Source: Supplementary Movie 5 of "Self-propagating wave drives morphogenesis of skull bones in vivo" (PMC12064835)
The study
The authors film explanted mouse embryo skull caps, measure tissue stiffness and use modelling and perturbations to ask how the frontal bones expand toward the top of the head.

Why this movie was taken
It is a labelling test in otherwise untreated E13.75 Osx1-GFP::Cre; R26RmT/mG explants cultured ex vivo. The Osx1 promoter, active in osteoblasts (bone-forming cells), drives a nuclear GFP::Cre fusion. Once enough Cre has built up, it recombines the mT/mG reporter and the cell also makes membrane GFP. Cells without Osx1 expression carry no GFP. The osteogenic front is the border between differentiated osteoblasts and undifferentiated mesenchyme. Single panel, apparently GFP in inverted grey (dark = signal); the display is not explained. Live movies of this line are shown in the paper as maximum projections. The file opens with a text card. A clock in minutes is printed (510 min at the end); frame interval not stated. Scale bar 20 µm. Anatomical directions are not labelled.

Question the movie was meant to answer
Where are cells with nuclear GFP, membrane GFP or both, and does this pattern change over time?

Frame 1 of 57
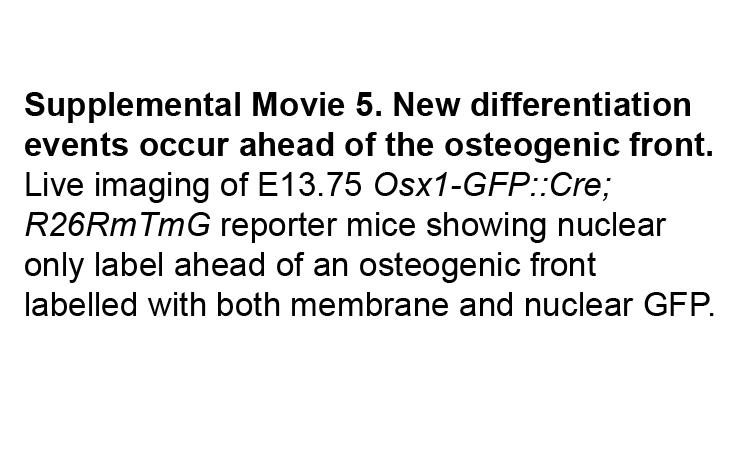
The frontal bone of the mouse skull forms by intramembranous ossification: mesenchymal cells condense and become osteoblasts directly, with no cartilage template. From other work, this step requires Runx2 and then Osterix (Osx1/Sp7), which commits cells to making bone matrix. At E13.75 the bone is a young sheet of osteoblasts, and its edge, the osteogenic front, faces undifferentiated mesenchyme toward the top of the head. The sheet could advance by recruiting new osteoblasts from that mesenchyme, by division within the bone, or by movement of existing osteoblasts.

The reporter works as a crude differentiation timer. A cell that switches on the Osx1 promoter first shows GFP::Cre in its nucleus; after Cre recombines the R26 locus and membrane GFP accumulates, its outline lights up too. Nuclear-only cells are therefore probably recent entrants, and doubly labelled cells have been committed longer. Membrane GFP is heritable, so a cell with outline alone would have lowered Osx1 expression. Nuclear-only label could also mean weak expression or inefficient recombination.

No tissue is visible yet, only a text card. It states the authors' conclusion, that nuclear-only cells lie ahead of a doubly labelled front, which the coming frames must test.

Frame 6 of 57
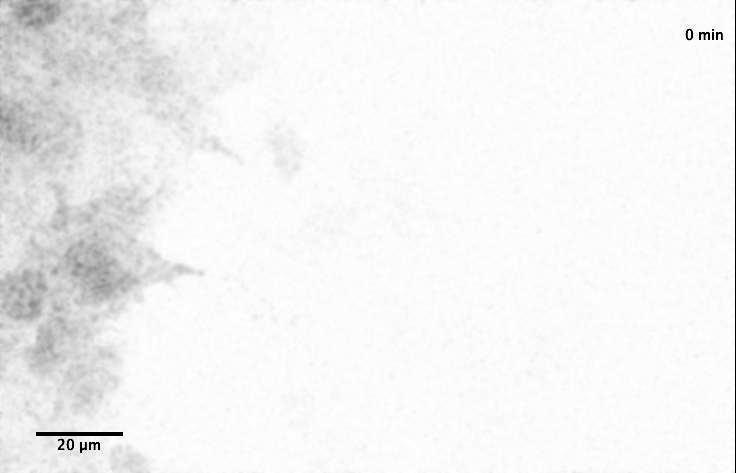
At the start of the recording, the osteogenic front is an irregular margin of committed osteoblasts facing mesenchyme with almost no detectable Osx1 reporter. Several cells at the margin carry both labels: rounded, stronger nuclear GFP::Cre sits within a fainter haze of membrane GFP that fills out the cell body. These cells have therefore expressed Osx1 long enough to recombine the reporter. Two of them extend tapering processes, one over 10 µm long, into the mesenchyme. The processes could be exploratory or adhesive contacts, but a single time point cannot show whether the cells are migrating.

About 10 µm beyond the nearest process lies a faint, isolated oval, roughly 8 by 12 µm, with no visible outline around it. Its size fits a nucleus, so it is probably a cell that has recently switched on Osx1 ahead of the front. Weak expression, or membrane GFP too dim to detect, remains possible. The mesenchyme farther out is essentially unlabelled, giving a baseline for spotting new nuclei.

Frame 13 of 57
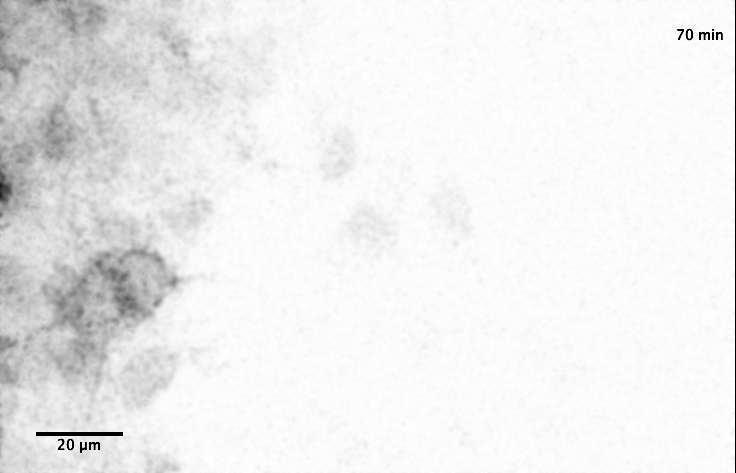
One osteoblast at the front rounds up, probably entering mitosis. Its nuclear GFP::Cre is distinct early on; by 50-60 min that boundary has blurred, and at 70 min a sharp membrane-GFP rim encloses a dense internal band. Its broad process has thinned to a thread, resembling a retraction fibre. The band could be condensed chromosomes or overlap with a neighbouring cell's membrane, so division is not yet established.

Ahead of it, two more faint, nucleus-sized ovals become distinct over the first 20-30 min, making three without visible outlines. Rising GFP::Cre with recombination still pending would explain this, though weak membrane GFP or focus changes could too.

The first oval moves about 12 µm into the mesenchyme, and its companions and a nucleus at the margin shift by similar distances in the same direction. This fits collective advance, but explant drift is possible because unlabelled mesenchyme offers no reference.

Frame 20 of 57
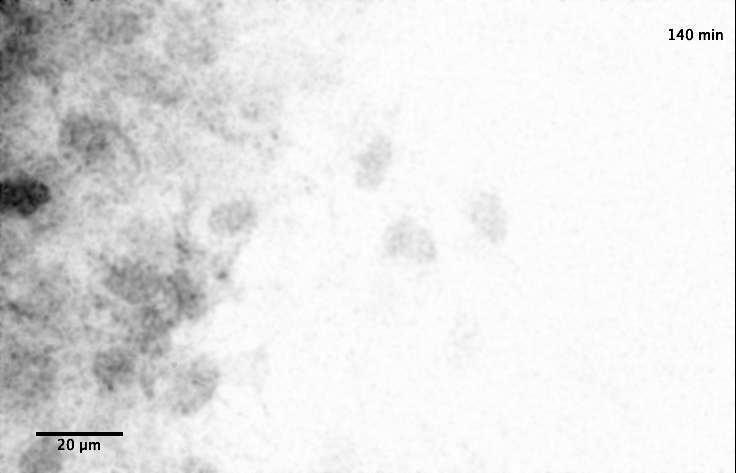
The rounded osteoblast divides, settling the question left open at 70 min. By 80 min two dense bars lie about 14 µm apart on either side of the earlier band, as expected for chromosomes separating in anaphase. By 90 min a membrane-GFP line runs between two cell bodies, and by 110 min each has a broader, nucleus-like mass, suggesting reassembled nuclei. The daughters line up roughly toward the mesenchyme but remain side by side at the margin, where thin processes extend again. Committed osteoblasts therefore still proliferate at the front.

The three nuclei ahead strengthen but gain no clear outlines, consistent with GFP::Cre accumulating before detectable membrane GFP; the bone also brightens, so focus may contribute. A fourth faint oval emerges nearby, probably another recent Osx1-expressing cell. The leading nuclei shift 8–9 µm and margin nuclei 10–11 µm in the same direction, largely preserving their spacing. This again fits collective advance or drift, rather than individual cells migrating away.

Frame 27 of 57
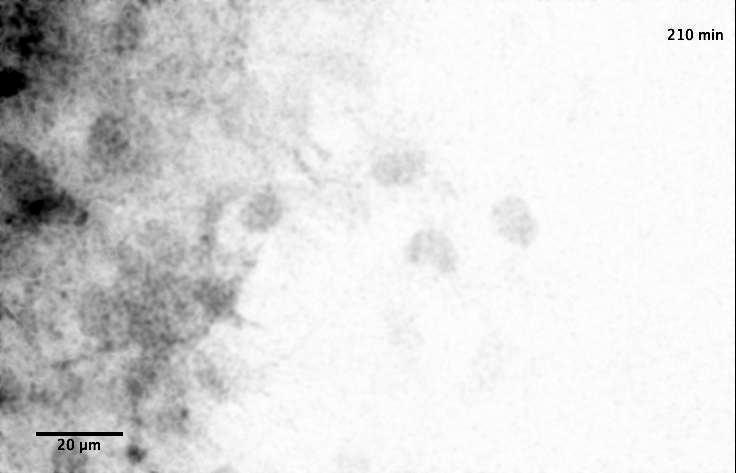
The osteogenic front and the cells ahead of it move together in a step: nuclei inside the bone, at the margin and in the mesenchyme barely move until 170 min, shift about 4–6 µm in the same direction by 200 min, then nearly stop. Such synchrony argues against independent crawling, but either tissue-wide displacement or explant drift would produce it.

A fifth faint nucleus emerges around 170 min between the margin and the fourth. It probably marks another cell accumulating GFP::Cre, so Osx1 may switch on in scattered cells rather than in strict order from the front, though focus could also reveal it.

The three stronger leading nuclei still lack clear outlines. From 190 min, thin membrane-GFP processes span much of the gap toward the nearest one. They more likely belong to a recombined margin osteoblast, but could be that leading cell's first membrane label.

Lower on the margin, one osteoblast probably divides. Its nucleus, about 16 µm long at 170 min, loses its boundary by 190 min; at 200 min two dense patches lie about 13 µm apart, oblique to the direction of advance, and two separate bodies remain at 210 min. I see no clear plate, so this division is less certain than the first.

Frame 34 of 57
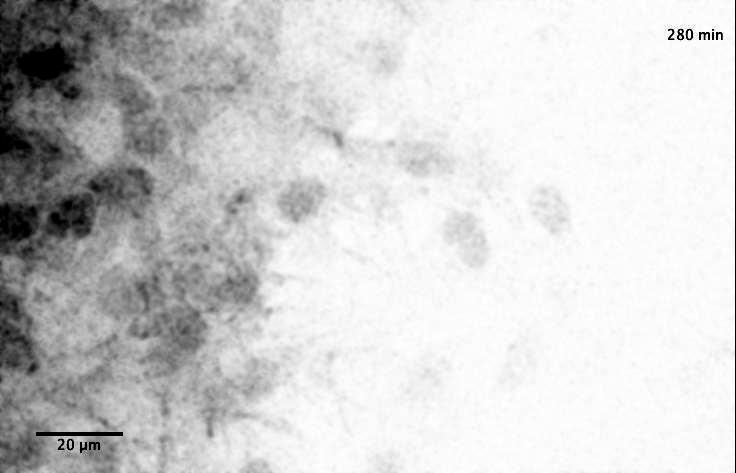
Osteoblasts within the bone are now changing their spacing, which whole-explant drift alone cannot explain. Behind the margin, two overlapping, densely labelled nuclei come apart and by 270–280 min lie next to each other as distinct bodies. I see no metaphase plate or anaphase, so division is unlikely; the cells may be spreading out of a stack, or tilt of the tissue may unstack them in projection. They end up adjacent, so an exchange of neighbours is not shown.

The wider front keeps advancing: the three leading nuclei shift about 6–9 µm and a margin nucleus nearly 10 µm, largely keeping their order. One of the two faint nuclei farther along instead moves roughly 10 µm mostly parallel to the margin, hinting at individual movement, though its weak signal makes tracking uncertain.

Margin osteoblasts extend more fine processes into the mesenchyme from about 250 min. One thread now reaches the nearest leading nucleus, and faint haze surrounds that cell, so it may be gaining membrane GFP or simply being contacted by a neighbour. The other two leaders still lack outlines, while another faint oval emerges beside the margin.

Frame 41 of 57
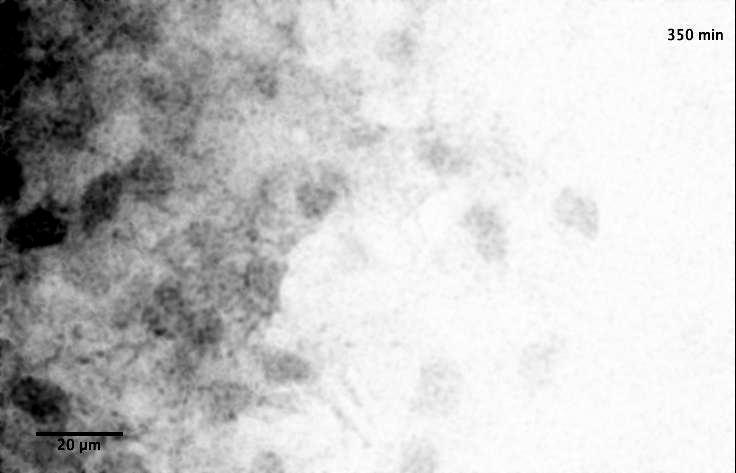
The osteogenic front becomes better filled in as osteoblasts at its margin keep advancing. Between the upper margin nucleus and those below it, the fringe of fine processes largely disappears after about 330 min, leaving a smooth membrane-GFP border by 350 min. Process retraction or cell bodies spreading forward could explain this. Lower down, a once-blurred margin nucleus becomes distinct and shifts about 7 µm toward the mesenchyme, with long processes still ahead of it.

The three leading nuclei move only about 4–6 µm and remain without clear outlines. The thread reaching the nearest one persists to about 340 min, then fades, so it was probably a transient process, from either a margin neighbour or that cell itself; faint haze still surrounds this leader.

Deep in the bone, one strongly labelled nucleus appears to slip about 6 µm back, away from the margin, between 310 and 330 min, then is lost in the brightening sheet, while nearby nuclei edge outward. This hints at relative movement within the sheet on top of any drift, though nuclei stacked in projection are hard to follow here. I see no clear new division.

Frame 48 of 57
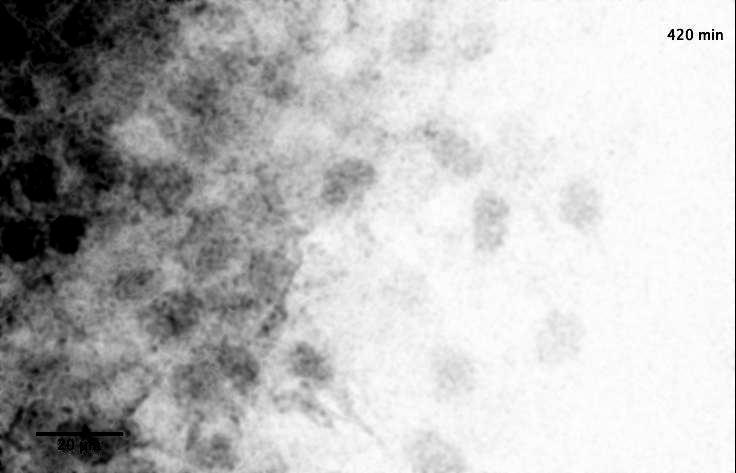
Osteoblasts keep dividing inside the advancing bone. Deep in the sheet, a strongly labelled nucleus compacts into a dense plate at 370 min, and by 380 min two dense bars lie about 13 µm apart along the direction of advance, as expected in anaphase; the two bodies look rounded by 420 min. Just behind the margin, a second osteoblast shows a metaphase-like plate inside a cleared cell at 390 min. By 400 min two dense masses lie about 13 µm apart, roughly parallel to the margin, and paler nuclear signal later replaces them. One division would add length toward the mesenchyme and the other width along the margin; two cases cannot show whether divisions are oriented.

The upper margin nucleus advances about 8 µm, while the three leading nuclei move only about 1–5 µm. Uniform drift cannot explain this closing gap, so the front is probably catching up with them.

The two fainter nuclei farther along strengthen, and another emerges ahead of the upper front, with one more just becoming visible between the margin and the leaders by 420 min. All still lack clear outlines, consistent with GFP::Cre preceding detectable membrane GFP.

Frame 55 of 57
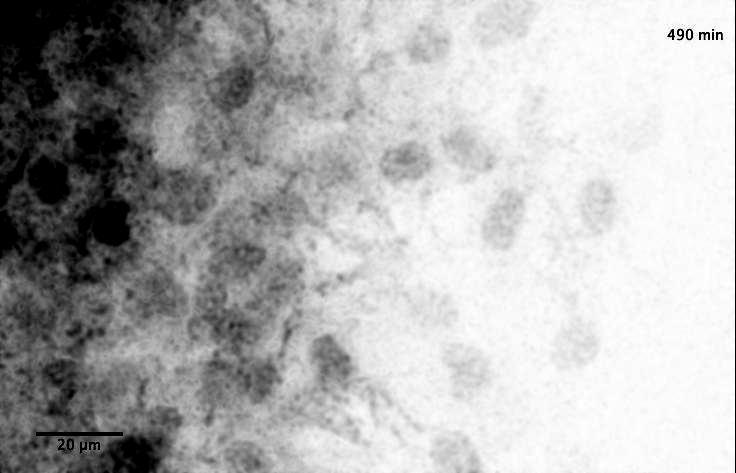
The osteogenic front is closing on the cells ahead of it. The upper margin nucleus advances about 13 µm, roughly 10 µm of it by 460 min, and a dense nucleus deep in the bone about 10 µm, while the three leading nuclei move only 3–4 µm, so its spacing to the nearest leader shrinks from about 25 to 15 µm. Osteoblast movement or pushing from behind could drive this. The lower margin nucleus moves only about 5 µm, so advance is uneven.

Just behind the margin, an osteoblast nucleus becomes coarse, then ragged at 450 min. At 470 min two dense bars lie about 13–14 µm apart along the direction of advance, probably anaphase, and paler signal replaces them by 480–490 min.

From about 430–440 min, fine processes reappear along the previously smooth border, so that smoothing was temporary.

A faint nucleus between the margin and the leaders becomes distinct at 430–440 min, and another emerges beyond the leaders from about 460 min. The leaders still lack clear outlines after more than seven hours, but weak haze and thin threads now lie among them. These could be their first membrane GFP or processes from neighbours.

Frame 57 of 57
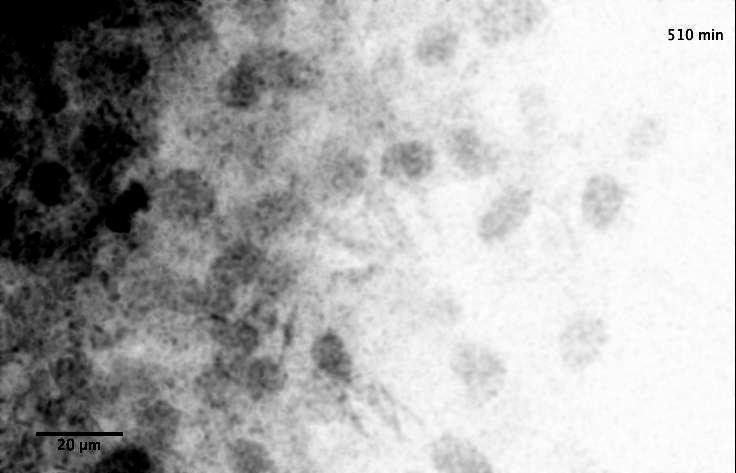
The frontal bone ends the recording with its reporter pattern intact: doubly labelled osteoblasts form the sheet and its fringed margin, while cells with mainly nuclear GFP::Cre are scattered ahead. The farthest faint nucleus becomes more distinct by 510 min, so Osx1 reporter still seems to be accumulating in the mesenchyme. Over 8.5 hours, no tracked leader clearly gains an outline, although weak threads of membrane GFP now run between the leaders and could belong to them or to neighbours. The movie therefore supports the spatial order, but does not establish the switch from nuclear-only to double label.

Advance has paused, since the upper margin nucleus and nearest leader stay about 15 µm apart. Another leader turns its elongated nucleus by a further 15° or so almost in place, probably reflecting cell reshaping or local forces.

Deep in the bone, a very dense rounded nucleus buds a lobe at 500 min and is bilobed, about 15 µm long, by 510 min. It is a daughter of the cell that divided at 370–380 min, so a second mitosis only two hours later is unlikely. Squeezing through a narrow space, fragmentation in a dying cell, or two nuclei unstacking remain possible.

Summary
The frontal bone grows as a sheet of Osx1-expressing osteoblasts bordering mesenchyme that has little or no reporter. From the first images, nuclear GFP::Cre and membrane GFP mark the sheet and its fringed margin, while a faint nucleus without an outline lies ahead. Three such leaders are distinct by 70 min, and more nuclei emerge until about 460–510 min, probably as scattered mesenchymal cells switch on Osx1.

Osteoblasts also divide: one at the margin at 80–90 min, probably another there at 200 min, two farther back at 380–400 min, and probably one more at 470 min. The labelled population moves outward throughout, partly in synchronous steps (170–200 min) that could include explant drift. From about 280 min, spacing between cells changes, without a clear exchange of neighbours. The upper margin nucleus advances roughly 50 µm between 70 and 510 min, against 29–36 µm for the leaders. New expression ahead, division within and relative movement thus occur together, but the movie does not measure how much each contributes to growth.

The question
The movie answers the spatial part fairly clearly. Doubly labelled cells form the bone and margin, and cells with mainly nuclear GFP lie ahead (frames 13, 34, 48, 57). I could not identify any membrane-only cell, though overlapping membranes in the sheet make single cells hard to score. The temporal part is answered partly. This order persists while nuclear-only cells grow more numerous and the leaders' displayed nuclear signal rises about three- to fourfold from 70 to 510 min, but no tracked leader clearly gains an outline. Weak haze and threads of membrane GFP do appear around the leaders, nearest the front first and among the others late on; these could be their first membrane label or processes from neighbours. New differentiation ahead of the front is therefore a reasonable inference, but maturation to double label is not shown. Dim membrane GFP, weak Osx1 expression and changing focus remain alternatives, especially since the whole bone brightens.

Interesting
1. The front gains on the cells ahead. The gap from the upper margin nucleus to its nearest leader falls from about 37 µm at 70 min to 15 µm at 510 min, with the fastest closing at 420–460 min. Osteoblasts may migrate, be pushed from behind, or incorporate these cells. I am confident the gap closes, but not why; the study's own tracking movie (Supplementary Movie 4) reports few neighbour exchanges, so free migration through the sheet seems less likely. Labelling all nuclei and tracking them in 3D, with and without myosin inhibition, would separate movement from drift.

2. Osx1-expressing osteoblasts divide at the margin and deeper. Three of the five divisions or probable divisions (80, 380 and 470 min) lie roughly along the direction of advance, one is oblique and one parallel to the margin. Five are too few to establish a bias, but in the same study's Supplementary Movie 3, 14 of 16 marked axes lie within 45° of the growth direction, so oriented division could help lengthen the sheet. The 80, 380 and 400 min divisions are convincing. A chromatin reporter, many mapped axes and a brief proliferation block would test this.

3. Margin processes are transient: they largely disappear along one stretch after about 330 min and return from about 430–440 min. They may probe or pull on mesenchyme. The turnover is fairly clear, its function speculative. Sparse membrane labelling with imaging of actin and matrix, then laser cutting of processes, could test for traction.

